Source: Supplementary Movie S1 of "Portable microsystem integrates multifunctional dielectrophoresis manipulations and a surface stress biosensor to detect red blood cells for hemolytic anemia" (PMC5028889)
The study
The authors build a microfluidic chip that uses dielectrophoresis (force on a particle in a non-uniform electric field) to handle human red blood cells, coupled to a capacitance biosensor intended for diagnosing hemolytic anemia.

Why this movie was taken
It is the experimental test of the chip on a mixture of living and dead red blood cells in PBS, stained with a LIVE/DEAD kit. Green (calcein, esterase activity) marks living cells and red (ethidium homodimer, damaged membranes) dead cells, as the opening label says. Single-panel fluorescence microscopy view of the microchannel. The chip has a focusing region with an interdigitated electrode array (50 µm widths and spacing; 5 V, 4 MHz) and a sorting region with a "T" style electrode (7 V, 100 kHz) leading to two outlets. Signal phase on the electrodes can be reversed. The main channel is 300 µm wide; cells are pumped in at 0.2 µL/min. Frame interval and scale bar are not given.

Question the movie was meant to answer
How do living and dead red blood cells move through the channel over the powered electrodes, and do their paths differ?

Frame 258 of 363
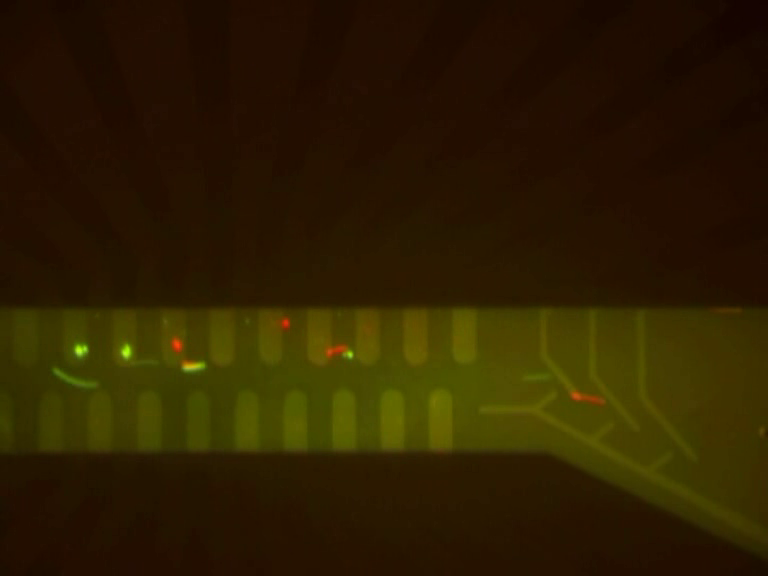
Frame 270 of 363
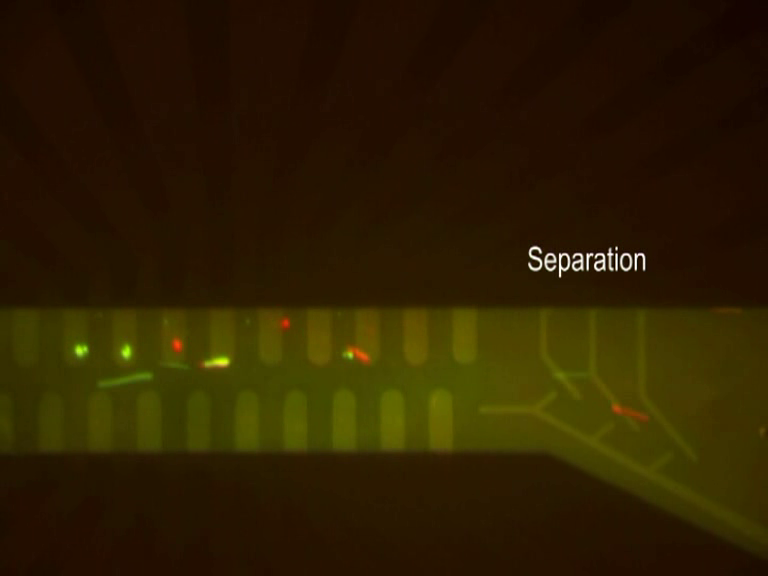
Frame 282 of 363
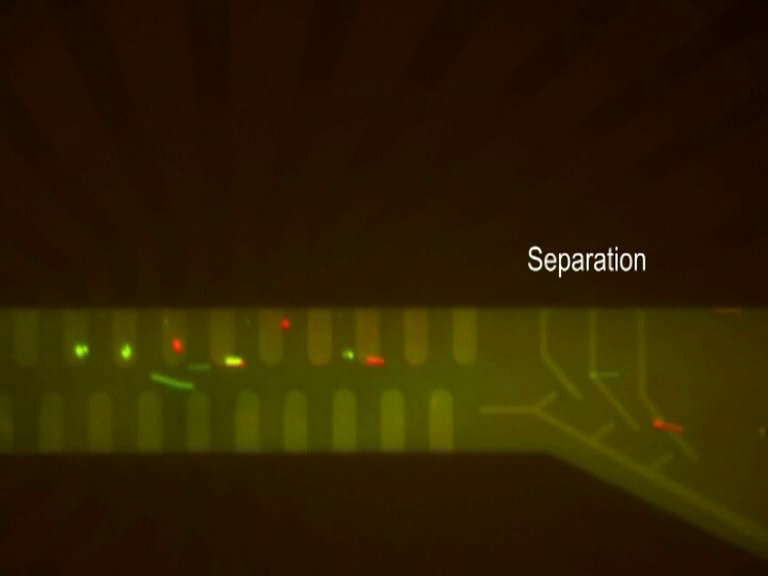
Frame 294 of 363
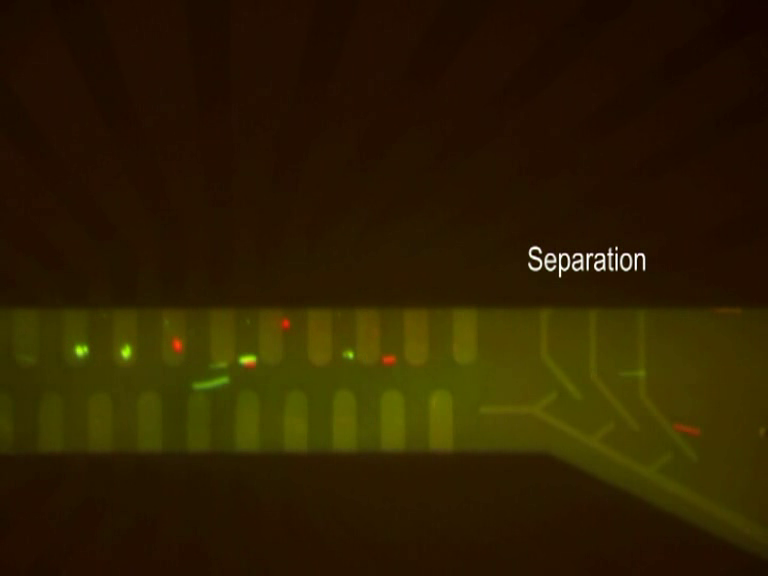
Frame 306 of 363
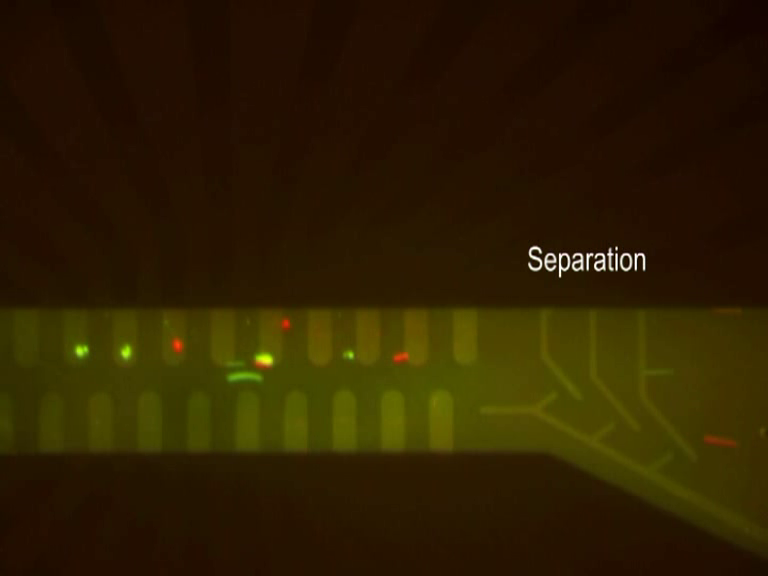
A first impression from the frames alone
The lateral swing has twice the electrode pitch, which simple alternating-polarity dielectrophoresis should not produce. Seen: the central living cell is low near one lower tip, high near the next, and repeats this across the array. Dead cells in the gap show the same swing. Known: dielectrophoretic force follows the gradient of field squared. In a strictly +,-,+,- array, moving one electrode along only flips the sign of the field, so field squared repeats every pitch. Inference: a two-pitch swing means either that the electrodes are not driven as a simple alternation (for example paired phases, unequal or floating fingers), or that a force linear in field, such as electrophoresis from a DC offset on the negatively charged cell surface, adds to dielectrophoresis. The latter would move living and dead cells alike and would not need electrical contrast in leaky cells, an alternative to the electrothermal stirring suggested in the summary.

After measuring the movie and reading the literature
Blood cells wobble once per two electrodes
Five of six tracked blood cells, living and dead, swung once every two metal fingers at places fixed in space, which equal, simply alternating fingers acting through ordinary dielectrophoresis should not cause; the real cause was not tested.

What moves the cells was not tested here: the movie has no field-off stretch and no record of finger voltages. What can be settled is how they move.

In this chip, red blood cells drift between two staggered rows of electrode fingers. The first reader noticed a sideways swing once every two fingers and argued that simple dielectrophoresis should not do that.

The swing is real. The movie holds only about 26 distinct exposures after frame 54, but streaks nearly join into paths. After correcting a 7-pixel drift, I followed six cells. Five, three dead and two green, swing clearly towards even lower fingers and away from odd ones; all 18 resolved lows fall at even fingers. In these five the two-finger period explains 71-86% of the slope and the one-finger period 1-25%. The sixth, double-stained and slow, shows it weakly (25%) and stops midway. A bright cell over the lower tips barely swings, and streaks outside my tracks agreed in sign in only 11 of 18 half-streaks. So this holds for most tracked cells, not for every cell.

The swing is fixed in space. The cells share one phase more strongly than any of 5,000 random shifts, while cells at different fingers moved opposite ways in 14 of 18 shared exposures. The paper credits the zig-zag to reversing electrode phase. Its text does trace a cell from second to fourth lower finger, so the step is in print, unremarked; its simulated path dips at successive fingers instead.

The symmetry argument holds. In a three-dimensional field calculation, ideal alternation gives no two-finger component and explains 2-3% of the slopes. The pattern drawn in Figure 7c, acting through field squared alone, does not produce these paths in the model.

What replaces it is open. Offset, paired or dead fingers can create a two-finger pattern, and Figure 8 draws two separate ground-referenced drivers that could differ. Yet no such wiring I tried explained more than 38%. A linear force from alternate fingers fitted 53% with one gain but predicted left-out cells poorly (33% or less). A stray along-channel field did slightly better there (40%), with two gains. A plain sine wave beat them all, so the models are incomplete. Live and dead cells moving alike fits every option, including the paper's own Figure 4.

I put non-ideal drive at about 55% and a linear force at about 20%. The value is mainly corrective: the movie disagrees with the wiring diagram, the simulated path and the phase-reversal account. It is device physics rather than new biology. Measuring each finger's voltage and adding a blocking capacitor would decide it.

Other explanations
1. Linear force: electrophoresis or wall electroosmosis from a DC or low-frequency voltage on alternating fingers. FOR: two pitches arise naturally, live and dead move alike, one gain fits r2 0.51-0.53 at 32-42 um height, above every quadratic wiring tried. AGAINST: left-one-cell-out r2 only 0.28-0.33; a plain 97 px sine does better (0.58, cross-validated 0.49); the fit assigns nothing to the lower row; 4 MHz alone averages to zero and no offset is reported. Untested. About 22%.
2. Cross-term of the alternating field with a stray uniform along-channel field in phase with it: cross-validated r2 0.22-0.40, the best of the physical models, but two gains and no known source. About 8%.
3. Phase reversal in time, the paper's account. AGAINST: no temporal period (r2 at most 0.05) and opposite simultaneous motion in 14 of 18 exposures; a global sign flip leaves field squared unchanged (established). Fast switching untested. About 3%.
4. Obstacles, trapped cells or flow shape. Trapped cells sit on consecutive upper fingers and elsewhere, not in a two-pitch pattern, and lows continue to finger 8. No field-off record, so not excluded. About 6%.
5. Tracking, drift, selection or repeated-frame artefact: unlikely given drift correction and phase lock (0 of 5,000), though held-out streaks agreed only 11 of 18. About 3%.
6. Something else: about 3%.

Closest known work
Nearest: PMC5028889 (source, opened). Same zig-zag in live and dead cells, and text that names second then fourth lower finger. Left as new: the measured two-pitch period, its lock to space rather than time, and its conflict with the paper's one-pitch simulated path, wiring diagram and phase account.
Nearest outside the source: PMC7345043 (opened, passages): model of two facing interdigitated rows with force computed in a repeating unit of one electrode pair per side; same periodicity reasoning, but sidewall electrodes, theory only, no two-pitch swing in the passages read.
PMC6187335 (opened, passages): two planar finger arrays entering a channel from both sides, blood cells deflected; reports net deflection, no periodic swing in the passages read.
PMC12566736 (opened, passages): electrophoresis, electroosmosis and dielectrophoresis together on interdigitated electrodes; bears on the linear rival, but with nanoparticles in deionised water.
PMC3988152 (opened, passages): in PBS-like media cell dielectrophoresis is mostly negative and electrothermal flow strong; questions the paper's positive-force account, says nothing on period.
Other hits were seen only as openings; none described an every-second-finger swing.

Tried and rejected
Temporal switching slower than an exposure (rejected). One-pitch period (rejected). Ideal alternation with field squared (rejected). Row common mode and uniform lateral-field cross-terms (poor). Live/dead phase difference (none seen: steepest descent at 72-75 px mod 97 in 3 dead and 2 green cells). Held-out streaks as independent confirmation (failed: 11 of 18). Automatic tracks of dead cell 3 and the later living cell broke and were re-linked by hand-chosen segments. S2 and S3 as movies (not openable).

